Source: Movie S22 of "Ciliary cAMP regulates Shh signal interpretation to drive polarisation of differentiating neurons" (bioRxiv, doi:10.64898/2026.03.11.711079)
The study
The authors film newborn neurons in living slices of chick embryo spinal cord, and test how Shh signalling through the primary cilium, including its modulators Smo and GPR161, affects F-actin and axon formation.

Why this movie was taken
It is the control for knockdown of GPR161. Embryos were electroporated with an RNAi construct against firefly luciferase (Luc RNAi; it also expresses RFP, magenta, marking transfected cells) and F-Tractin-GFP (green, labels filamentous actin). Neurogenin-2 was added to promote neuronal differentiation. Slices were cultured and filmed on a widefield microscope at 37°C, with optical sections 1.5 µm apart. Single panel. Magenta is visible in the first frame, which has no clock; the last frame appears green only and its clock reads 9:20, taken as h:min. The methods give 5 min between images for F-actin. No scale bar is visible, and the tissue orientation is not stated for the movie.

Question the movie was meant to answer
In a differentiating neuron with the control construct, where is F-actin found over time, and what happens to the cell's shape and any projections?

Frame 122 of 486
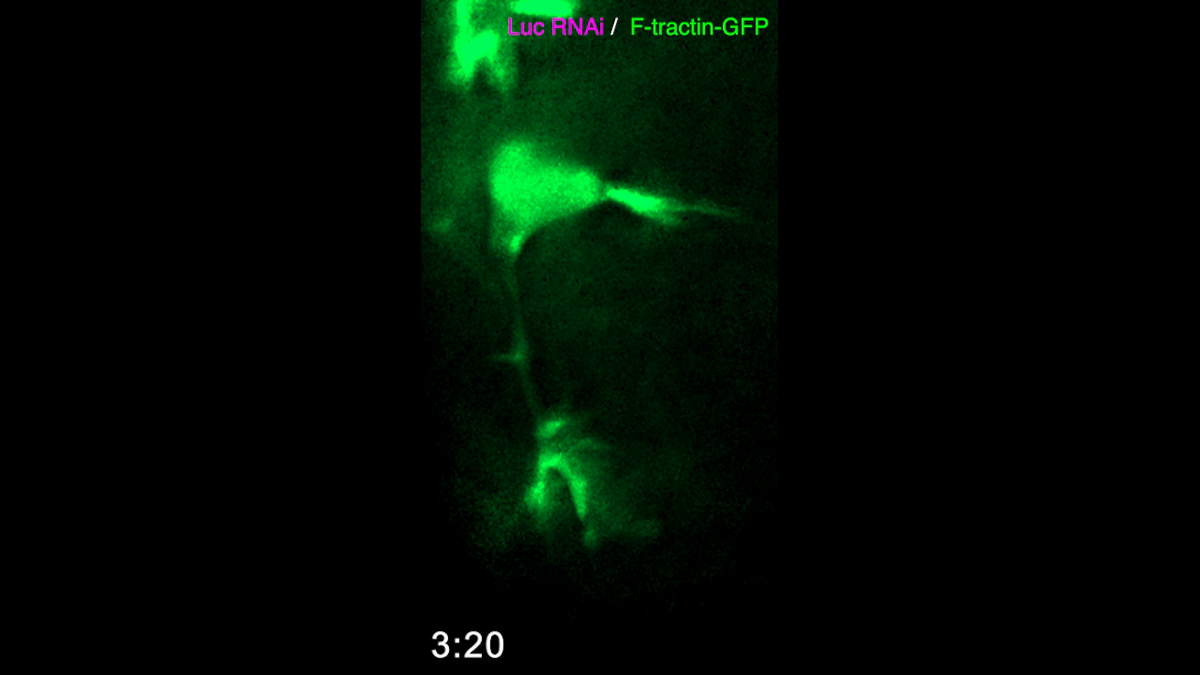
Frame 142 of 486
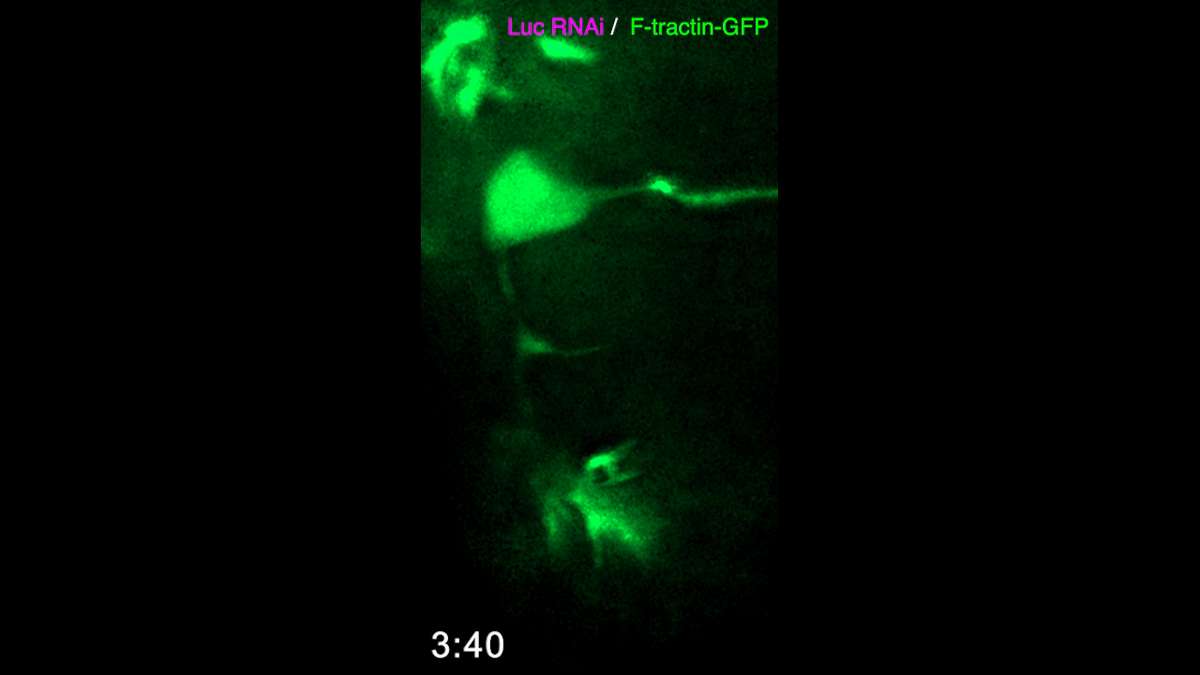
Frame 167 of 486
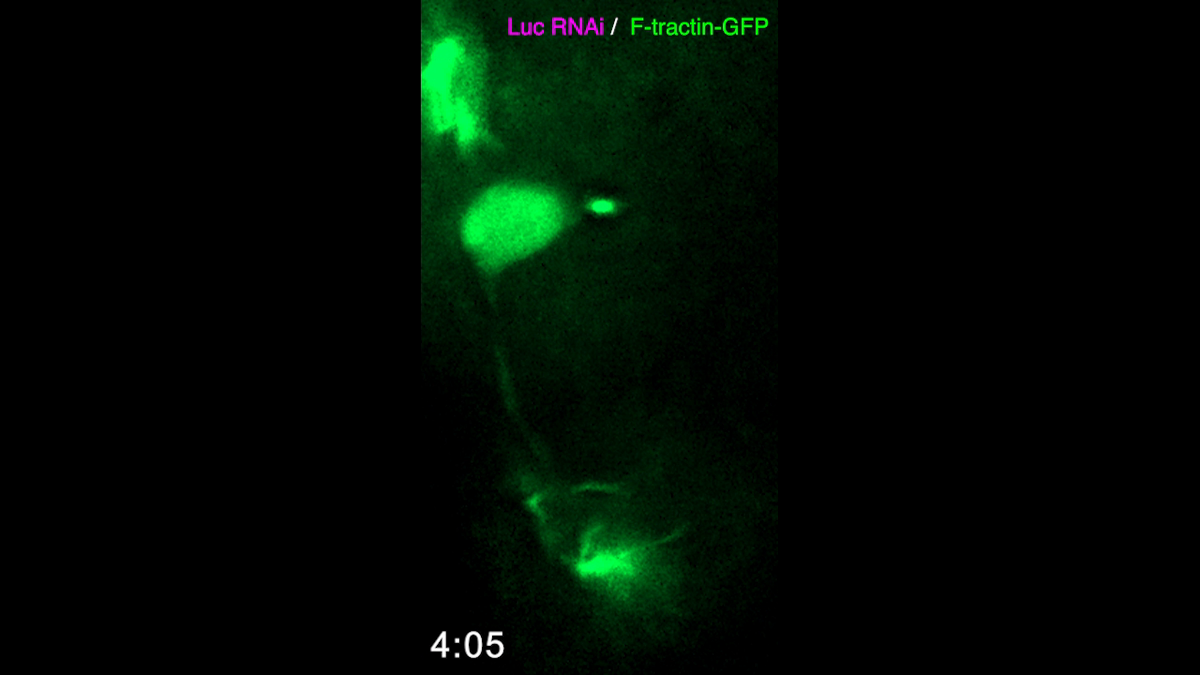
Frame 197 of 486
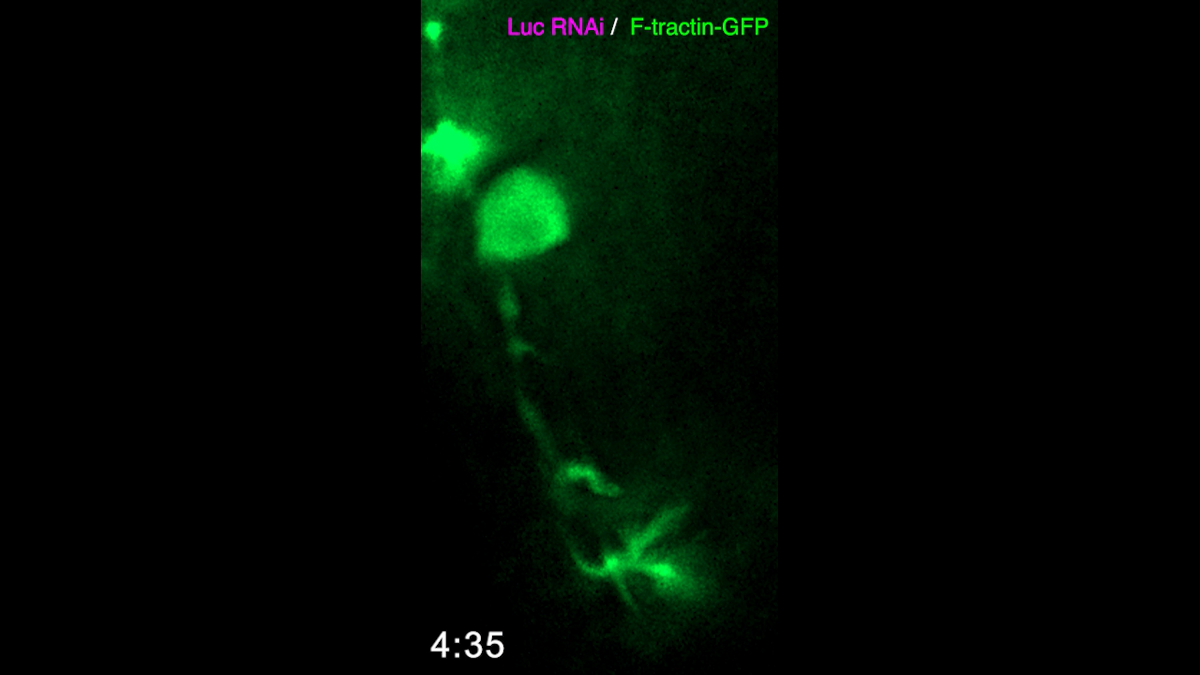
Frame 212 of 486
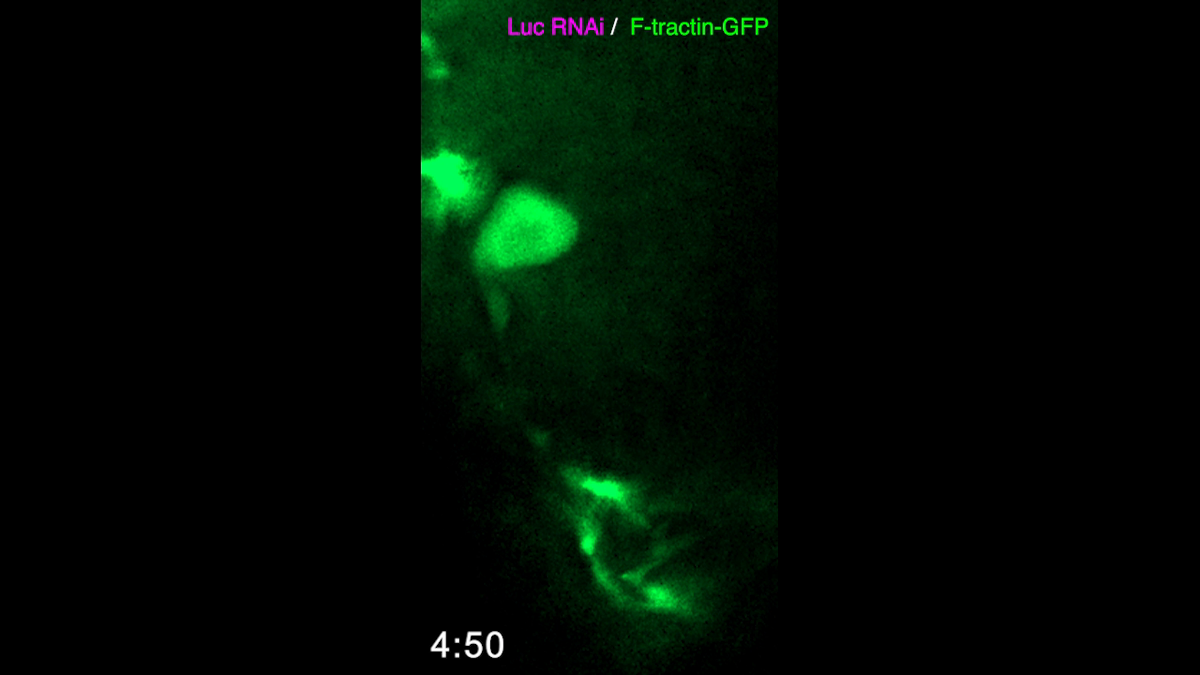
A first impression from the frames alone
Several parts of the neuron compact together as the side process collapses. Between 3:40 and 4:05 the side process buckles and shortens, the long mid-shaft filopodium disappears, the distal fan condenses into a knot, and the soma loses its side cone and rounds. Such near-simultaneous change at distant sites suggests a cell-wide event, such as a calcium or RhoA/myosin pulse, rather than only local loss of adhesion. The distal site spreads into a star again by 4:30 while the side process does not recover, so sites would differ in their ability to recover. It is one episode, and coincidence is possible.

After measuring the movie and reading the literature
Side branch collapses; whole-cell compaction is not shown
In one control chick spinal neuron a side branch is pulled in within about half an hour, but the changes elsewhere in the cell start at different times or are no larger than its usual fluctuations, so a cell-wide contraction is not shown.

What cannot be tested comes first: this is one cell and one collapse, sampled every 5 minutes with no calcium, RhoA or myosin reporter. Cause is therefore untested. Synchrony could be tested only to 5 minutes, and that test came out against the claim.

Newborn spinal neurons put out several actin-rich processes before keeping one axon. In this control cell a long side process stands beside the axon base. Its tip withdraws from the field edge to the soma between 3:40 and 4:10, at least about 23 um, and ends as a bright ball. A shaft filopodium is lost by 3:45. Both are seen.

The four sites do not compact together. The soma loses its cone first, half-way by 3:25-3:30, against 3:40 for the filopodium and 4:00 for the side tip. My first fan measurements included the movie's clock; the corrected ones are in a check. They show a real but modest change: bright distal area reaches its movie maximum at 3:55 and skeleton length falls 15%. But the hull changes by only 3% and its earlier fall was at 3:35. The skeleton drop is at the 15th percentile of windows and is one of five such clusters. Three of the others come later, with no long side process to collapse. Sites are uncorrelated from frame to frame.

The fan shifts ventrally during the episode, but by only about 2 um relative to the soma, so axon advance is weak evidence and I do not rest the conclusion on it. Focus or drift may contribute: there is haze around the bright centre and background registration failed.

None of four other movies shows joint compaction, by eye. In the DMSO control a growth cone is compact while the soma process stays extended. In the knockdown, two projections withdraw while a third has grown out.

The nearest known result is in zebrafish spinal neurons, where transient processes retract at about the same time but not strictly synchronised (PMC6584357). A soma-driven actin wave that retracts all neurites is known in cortical neurons (PMC13538037), and calcium-driven retraction in culture (PMC5484694). Neither is shown here.

The source paper shows this side process in three panels and not in the fourth, in Fig 5A and Fig S6A, without comment. What remains is small: one control neuron, filmed as an example of a single stable axon, carried and lost a long second process.

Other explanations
1. Cell-wide calcium, RhoA or myosin pulse, about 8%. FOR: rough coincidence, bright retraction ball, distal brightening. AGAINST: soma first, hull unchanged in the window and already lower at 3:35, no site-to-site correlation. No reporter for calcium, RhoA or myosin, so the mechanism is untestable here.
2. Long-range competition between axon and side process, about 12%. FOR: side process goes as the fan shifts ventrally; precedent in PMC5484694. AGAINST: advance relative to soma is small; one event.
3. Focus or drift as a contributor to the 'knot', about 25%. FOR: haze around it; soma also moves ventrally ~37 px from 3:40 to 4:10. AGAINST: soma-relative measures give the same picture. Background registration failed, so not excluded.
4. Identity of the side process as the retracting apical process, about 35%. FOR: normal at this stage. AGAINST: starts beside the axon base and has growth-cone-like actin; orientation not stated.
Percentages for 3 and 4 overlap with the main explanation.

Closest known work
Nearest, PMC6584357 (opened, passages): zebrafish spinal neurons retract transient basal protrusions and then the apical process; the two come at roughly the same time but 'do not appear to be strictly synchronized', and an extra ventral branch was quickly retracted. Same: transient processes of newborn spinal neurons being lost. Differs: species, membrane label, mostly before the axon.
PMC13538037 (opened, passages): soma-initiated actin waves with myosin-II-dependent retraction of all neurites in cortical neurons, in culture and slices, with cross-correlation. Same idea as the reader's; differs in many cells and a measured wave.
PMC5484694 (opened, passages): NT-3 on an axon makes minor neurites retract through calcium waves and RhoA in cultured hippocampal neurons; there the axon elongates.
PMC10482005 (opened, passages): apical process retraction in chick spinal slices.
PMC5741660, PMC3911915: abstracts only.
Left as new: only an F-actin view of one such withdrawal in one control chick neuron.

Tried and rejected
My first distal measurements: contaminated by the clock, replaced by a check. The leading edge in a check sat at row 641 in every frame, which exposed the fault. Background and neighbour registration for drift: errors 0.44-0.96, unusable. Mid-shaft width: its drop is in the lowest 2% of windows, which goes against my reading, but the band contains the fan before about 3:00 and little to lose after 3:45, so the rank is not clean. Soma segmentation fails at 4:50 and at some later times beside a touching neighbour, which adds noise to soma correlations. Side-region area includes the soma cone, so tip position was preferred. Needed but not possible here: faster imaging, original z-stacks, calcium or RhoA reporter, many cells.

